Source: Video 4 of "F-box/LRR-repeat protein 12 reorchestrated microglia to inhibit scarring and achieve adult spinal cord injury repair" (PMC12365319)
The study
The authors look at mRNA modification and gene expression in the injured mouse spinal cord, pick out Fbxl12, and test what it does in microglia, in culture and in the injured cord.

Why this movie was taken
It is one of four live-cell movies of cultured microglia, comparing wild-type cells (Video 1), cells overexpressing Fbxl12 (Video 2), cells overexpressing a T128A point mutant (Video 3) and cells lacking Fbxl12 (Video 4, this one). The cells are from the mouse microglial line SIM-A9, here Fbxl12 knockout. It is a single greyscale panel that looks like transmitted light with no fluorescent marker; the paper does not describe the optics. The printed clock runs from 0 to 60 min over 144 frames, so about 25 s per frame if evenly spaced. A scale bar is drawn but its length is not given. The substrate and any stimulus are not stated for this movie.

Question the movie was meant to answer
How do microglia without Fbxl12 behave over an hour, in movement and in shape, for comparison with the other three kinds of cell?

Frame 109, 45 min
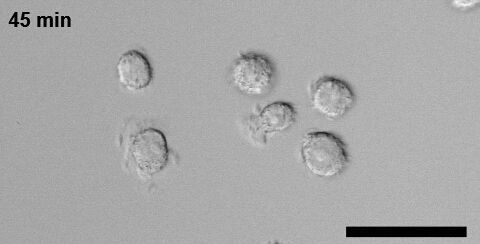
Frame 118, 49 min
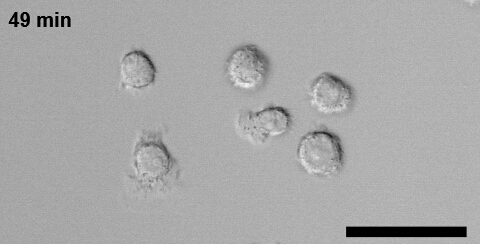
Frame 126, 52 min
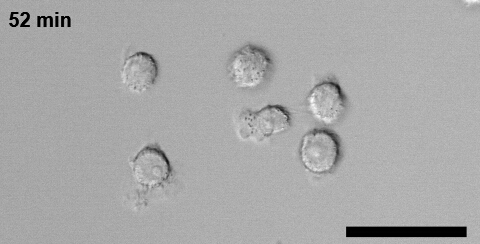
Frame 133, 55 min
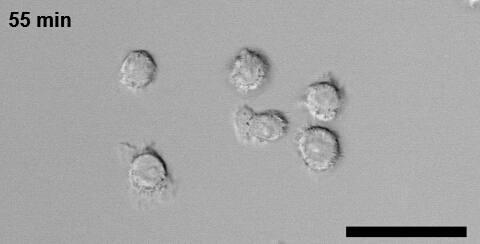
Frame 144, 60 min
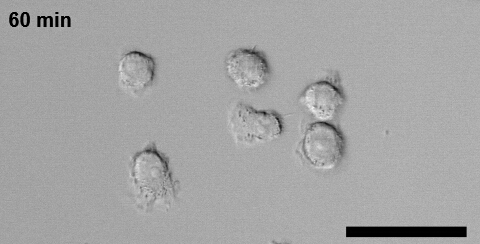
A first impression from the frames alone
Threads from the middle cell point toward a cusp on the round cell, so some may be under tension or meet a protrusion from the other side. Seen: a faint line is already present at the middle cell's rear near 42 min. Lines cross most of the gap at about 47, 52 and 54 min. From about 54 min the round cell has a pointed spike or corner on the side facing the middle cell, still present at 60 min, when the middle cell's thread slants toward it but seems to stop short. Inference: the cusp could be the round cell's membrane tented by a pulling thread, or its own filopodium directed at the thread. Either would make the threads more than passive retraction fibres. Against this, the round cell also has a spike on the opposite side near 56 min, so the alignment may be chance.

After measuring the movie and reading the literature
Thread and neighbour's spike pass side by side
A crawling mouse microglial cell has fine threads at its rear that reach towards a neighbour, and the neighbour puts out a spike on that side, but in every measured frame of this one event the thread runs below the spike, so the two are not shown to pull on or meet each other.

The tests that would show tension or contact, cutting the thread, labelling both membranes and imaging in depth, cannot be run here. Everything below comes from one pair of cells in one movie.

As the middle knockout microglial cell slowly withdraws to the left, fine threads appear at its rear. They are real: in 15 frames chosen between 114 and 144, a refitted line has a contrast of 4.1 to 10.4 grey levels, against a maximum of 3.1 for the same fit moved to empty areas. They span most of the gap near 114-115 and 125-132, and the last one ends short of the round cell at 139-144.

The round cell's spike is also real. It grows leftward from frame 129 to 132, becomes a broad corner, and is pointed again at 144.

What fails is the claim that the thread points at the spike. It passes below the round cell's leftmost point in 15 of 15 measured frames, 10 of which have a spike or corner, missing by 4 to 11 pixels. At 131-132 thread and spike lie side by side. A membrane tented by a thread should have its apex on the thread; the offset instead grows to 9-11 pixels at 140-144, after which the spike remains. The round cell also makes points on its right side and corners elsewhere, and another thin thread heads for the lower big cell.

Some measurements go against independence. Thread slope follows the height of the round cell's left edge (rho -0.96; -0.90 with time removed; -0.62 in frame-to-frame changes), although in frames 129 onward the time-corrected link is not significant (-0.40). In 125-132 the thread's far end moves with the round cell (rho 0.82, seven frames), but only by about 2.5 pixels while a control cell moved 1.4, and the link is absent at 139-144. A passing touch on the lower flank, away from the spike, remains possible. I could not measure how often the cell makes spikes.

The other three movies show no comparable separation in sampled frames, so a knockout effect cannot be tested. The paper uses these videos for motility only and counts filopodia in fixed cells.

In the nearest paper opened, live macrophages extend protrusions from one or both cells that intertwine and fuse (PMC5561213). Little is left as new. The simplest account, inferred, is ordinary rear threads beside a separate spike, with a possible passing contact.

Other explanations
(1) The thread briefly touches or adheres to the round cell's lower flank in 125-132, away from the cusp: about 35% (compatible with the best explanation). For: it reaches or passes under the edge and its far end follows the cell (rho 0.82, n=7). Against: no depth information, autocorrelated frames, a shift of about 2.5 px with 1.4 px movement of the control cell, no coupling at 139-144. (2) Cusp is membrane tented by the thread: about 5%. For: slope and leftmost height co-vary, also with time removed over all frames. Against: the apex should lie on the thread but misses it in 10 of 10 spike or corner frames; the spike extends alongside the thread; it outlasts it. (3) The round cell's own filopodium is directed at the thread or its owner: about 15%. For: the spike grows at 129-132 just after threads span the gap; slope coupling. Against: it does not close on the thread, the cell also points elsewhere, one event. (4) The slope coupling is a shared cause (cell-edge movement plus thread root moving down), without mechanical linkage: about 50%. For: 5 of the 15 frames have no spike; within 129+ it is not significant once time is removed. Against: over all frames it survives (-0.90), and control for middle-cell height leaves -0.94. (5) Imaging artefact: about 3%; line contrast exceeds the displaced-fit maximum in 15 of 15 chosen frames, and the top-left control cell's height stayed within 2 px.

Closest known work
NEAREST, PMC5561213 (opened): live imaging of RAW macrophages; thin bridges form by filopodia-like protrusions from one or both cells that intertwine and fuse; cell dislodgement is reviewed as the other mode. Same: thin threads between related cells, protrusions from both sides. Differs: there they join and carry material; here spike and thread pass each other and joining is not shown. Left as new: only the side-by-side passing in one knockout pair, which is no new kind of event. PMC6750930 (opened): mouse peritoneal macrophages leave substrate-attached membrane particles when filopodia and lamellipodia retract, often at the lagging pole. Same: retracting protrusions in a related cell. Differs: residue on substrate, no neighbour. PMC12002979 (opened): microglia-neuron nanotubes; they must be shown to lie above the substratum to be told from filopodia, which this movie cannot do. PMC13237313 (opened): review of protrusion and dislodgement modes and of double filopodial bridges tied by N-cadherin. PMC9616887 (abstract only): multiciliated cell precursors pull on vertices with filopodia; a directed pull, not shown here.

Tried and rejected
Automatic line search across frames 97-144 was caught by fringes at the cell edge and gave erratic angles; replaced by hand-seeded refits, which select visible frames and leave 133-138 unmeasured although the spike is present there. Whole-outline segmentation failed on the shading. Polar protrusion counts for the round cell were dominated by the dark shading edge and neighbouring cells and missed visible corners at 136-144; they flagged left protrusions in 26 of 96 early frames, partly from the adjoining cell, so no base rate is claimed. The slope-edge correlation was a test of the first reader's idea and came out in its favour over all 15 frames; it fails only when 129+ is time-corrected, and does not remove the offset. The upper cell could not serve as a control, its measured height ranging 64.9-74.0. An earlier separation of the middle cell from the lower big cell (66-89) gave at most faint short lines. No micrometre values: the scale bar has no length.

